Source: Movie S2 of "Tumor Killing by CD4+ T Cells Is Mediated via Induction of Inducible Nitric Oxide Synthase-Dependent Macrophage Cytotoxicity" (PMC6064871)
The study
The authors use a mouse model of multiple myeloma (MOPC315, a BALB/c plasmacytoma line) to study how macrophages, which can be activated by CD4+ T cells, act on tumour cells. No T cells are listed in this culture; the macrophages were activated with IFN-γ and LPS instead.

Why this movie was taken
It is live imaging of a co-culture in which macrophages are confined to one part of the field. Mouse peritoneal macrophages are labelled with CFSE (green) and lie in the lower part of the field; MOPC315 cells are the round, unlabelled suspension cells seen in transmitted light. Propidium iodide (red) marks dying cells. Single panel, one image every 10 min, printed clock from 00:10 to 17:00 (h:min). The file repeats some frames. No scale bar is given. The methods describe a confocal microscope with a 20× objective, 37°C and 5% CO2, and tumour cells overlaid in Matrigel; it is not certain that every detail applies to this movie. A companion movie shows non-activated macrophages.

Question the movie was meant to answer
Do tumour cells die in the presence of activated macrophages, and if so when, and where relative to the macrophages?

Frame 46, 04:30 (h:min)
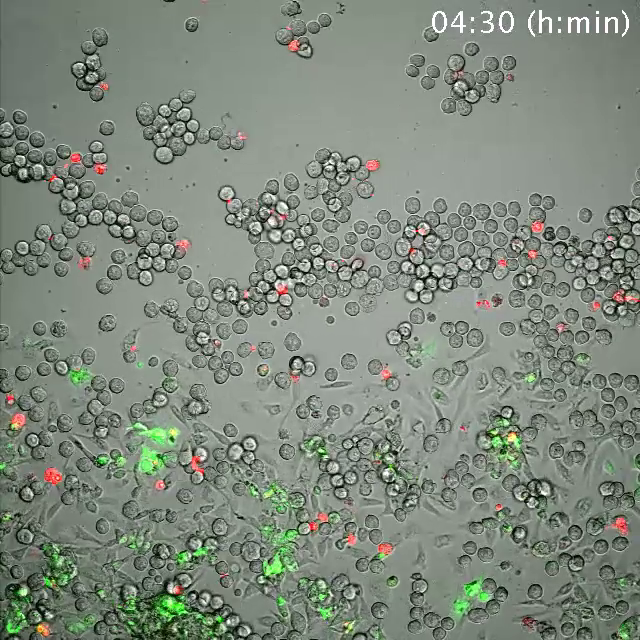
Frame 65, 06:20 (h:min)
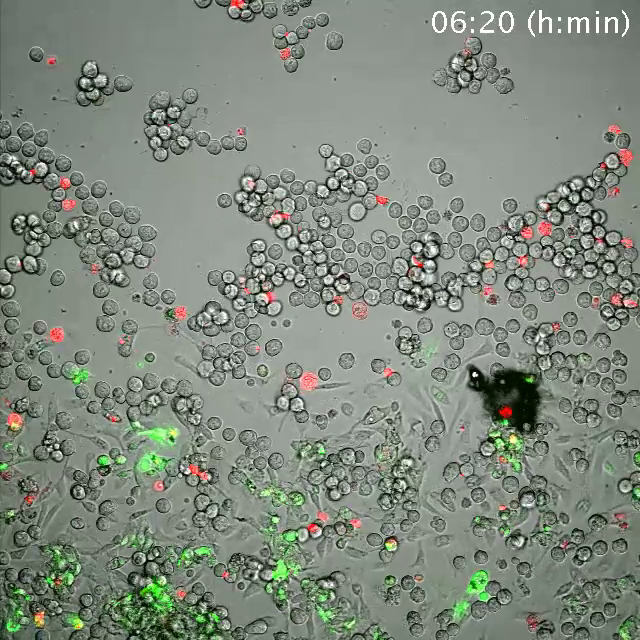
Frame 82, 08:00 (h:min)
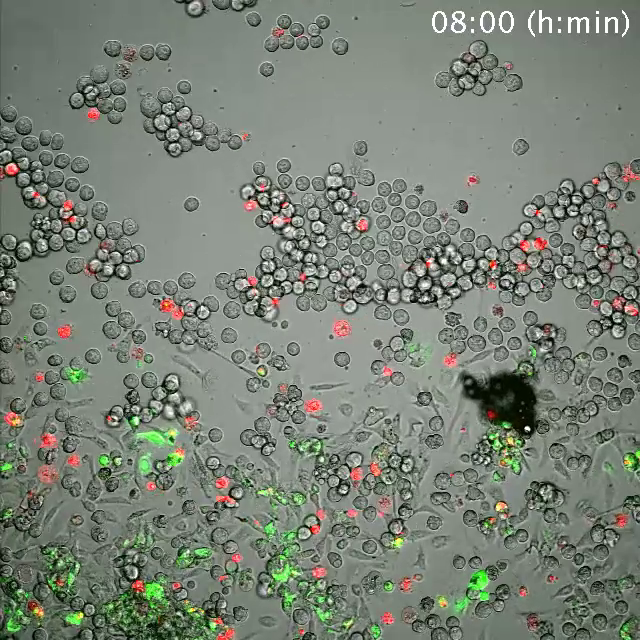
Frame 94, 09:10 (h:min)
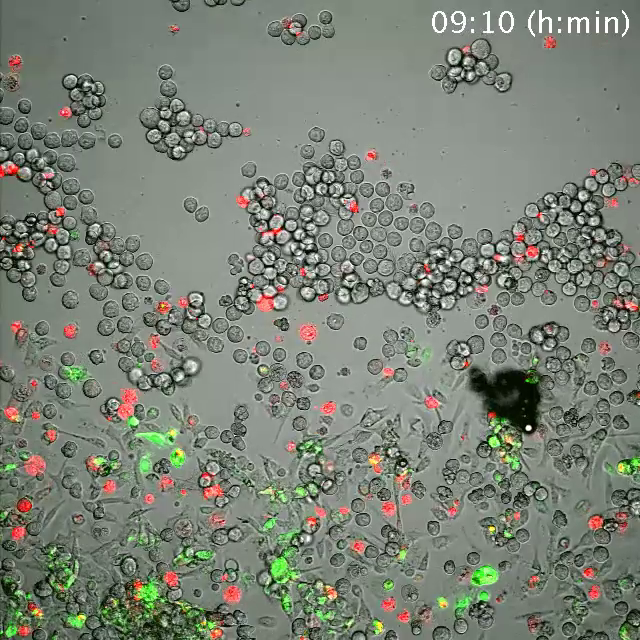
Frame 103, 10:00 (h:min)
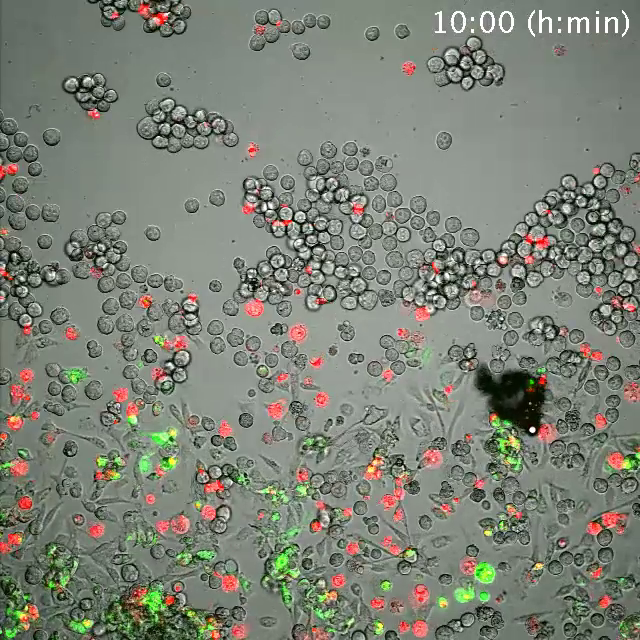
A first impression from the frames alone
The corpses change type: small ragged ones early, large swollen discs later. In the first four hours most propidium-iodide-positive bodies are small, compact or fragmented and occur in both regions. From about 05:00 a second type appears at the border, and it dominates by 10:00-11:00: large, pale, evenly filled discs often wider than live myeloma cells. This is visible in the frames. Background death and macrophage-associated death may therefore leave different corpses. Swelling with a long-lasting outline fits a lytic end stage such as primary necrosis, gasdermin-type secondary lysis or NO-driven energy failure (inference). If so, corpse size would separate induced from background death better than dye counts, and the rise in induced death would be steeper than total counts show.

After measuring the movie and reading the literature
Some dying myeloma cells bleb, then swell
Near activated macrophages, myeloma cells fill with death dye as discs about the size of a live cell or slightly larger; about half of those that could be traced had first become lumpy or blebbed, as in apoptosis, so these discs are probably a late stage of death rather than a separate kind.

No caspase, annexin or gasdermin marker is in this movie, so what breaks these cells open is untested. What can be seen is the order of shapes, and it argues against two separate kinds of corpse without settling a single route.

The size change is real. Large solid dye-positive bodies rose from 0.4 per frame in the first four hours to 62 per frame after 14 h, at every threshold tried. They were most frequent in the macrophage region and then the border. Only 9 of 107 shrank to compact size within two hours. Onset sizes rise too, but 4 of 18 randomly checked onsets were corpses drifting in.

The description was too strong. Twelve chosen discs mostly measure 19-21 px against 17.5 px for live cells, and by half-height width only 5-9% of bodies exceed live size. Sizes are broad, without two clear groups. Small bodies also accumulate, a disc is present by about 04:10, and large bodies are brighter, not paler.

What comes before the dye? In a random sample of 18 strict onsets, 10 could be traced. Five had a lumpy or blebbed dye-negative stage, two of them clear. Five did not: four were granular or vacuolated and one was smooth. An earlier hand-picked set had looked more one-sided. The paper's caspase 3/7 rise and protection by Bcl-XL or Bcl-2 favour apoptosis followed by secondary necrosis, which I put at about 60%. Primary lysis stays open at about 25%, and both may occur.

The non-activated companion has no filled discs after eight hours. Yet about 6 of its 9 new deaths leave roughly cell-sized ghosts, and one blebbed first. Much of each ghost there shows no red, unlike all twelve discs measured here. Dye or display settings, or a true difference in dye entry, could explain this; the files cannot decide. The proposal that corpse size separates induced from background death is therefore not supported.

The source paper describes mitochondrial apoptosis and short-range killing; the passages searched do not mention the lytic end. Blebbing, ballooning and dye entry in that order are known, with DFNA5/GSDME as one mechanism and label-free descriptions. What remains new is only a further example, in myeloma cells beside activated macrophages. Faster imaging with caspase and gasdermin tests and matched dye settings would decide the route.

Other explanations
1. Primary lytic death (NO-driven energy failure, primary necrosis) as main source: about 25%. For: 5 of 10 traced random onsets showed no blebbing in 90 min, and 90 y231x441 and 92 y343x213 also went pale without blebs. Against: 5 of 10 did show lumps or blebs; Bcl-XL/Bcl-2 protection; blebbing may precede the window. Both routes may coexist.
2. Two corpse types that separate induced from background death: about 8%. For: 0 filled discs in S1 after 8 h. Against: about 6 of 9 S1 deaths leave roughly cell-sized ghosts; no two-class split; a disc by about 04:10 and rising small bodies in S2.
3. Dye or display difference between the movies, as a contributor to the S1/S2 contrast: about 50%. For: 36-73% of a live-cell-sized disc shows no red in 9 of 9 S1 bodies, against 0-9% in 12 of 12 S2 discs. Against: it cannot explain the rise within S2. A true difference in dye entry is not excluded.
4. Segmentation merging or drift as main cause: about 7%. Drift arrivals inflate onset counts and merging occurs (85 y359x41: 37 px by threshold, 20 px by second moment). Against: isolated discs are plain by eye.
5. Discs collapse into compact bodies: 9 of 107 within 2 h; later fate not followed.

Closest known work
Nearest opened: PMC5216131 (passages). Apoptotic cells bleb, then balloon and take up propidium iodide through caspase-3 cleavage of DFNA5/GSDME; without DFNA5 they break into small apoptotic bodies. Same: the blebbing-ballooning-dye order. Differs: macrophages and 293T cells, drugs or virus, mechanism tested. Left as new: only that this order is visible in some MOPC315 cells beside activated macrophages.
PMC6994697 (opened by passages): label-free time-lapse separates apoptosis from lytic swelling; post-apoptotic bodies rupture later, with delayed dye. Differs: adherent prostate lines, drugs.
PMC6064871 (source, opened): mitochondrial apoptosis by macrophage NO; lytic end not described.
Search entries only, not opened: PMC6288192 and PMC12697764 (GSDME not always needed), PMC12905583 (GSDME low in human myeloma), PMC4449231 (NO-dependent lysis of L929 cells by peritoneal macrophages).

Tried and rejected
Hough-circle live size failed (median 11-12 px, plainly too small), replaced by a texture profile, which is unreliable on discs (10-90%: about 4-24 px across periods), so disc size was taken from dye. A check returned nothing and was rerun as a check. The mixture test gave no two-class split. The hand-picked strips overstated the blebbing route; the random sample was added and lowered it. Only 9 of the 39 strict onsets were in the hand-picked set. Not done: blinded scoring, formal distance-from-border analysis, caspase/gasdermin/iNOS tests (impossible with these files).

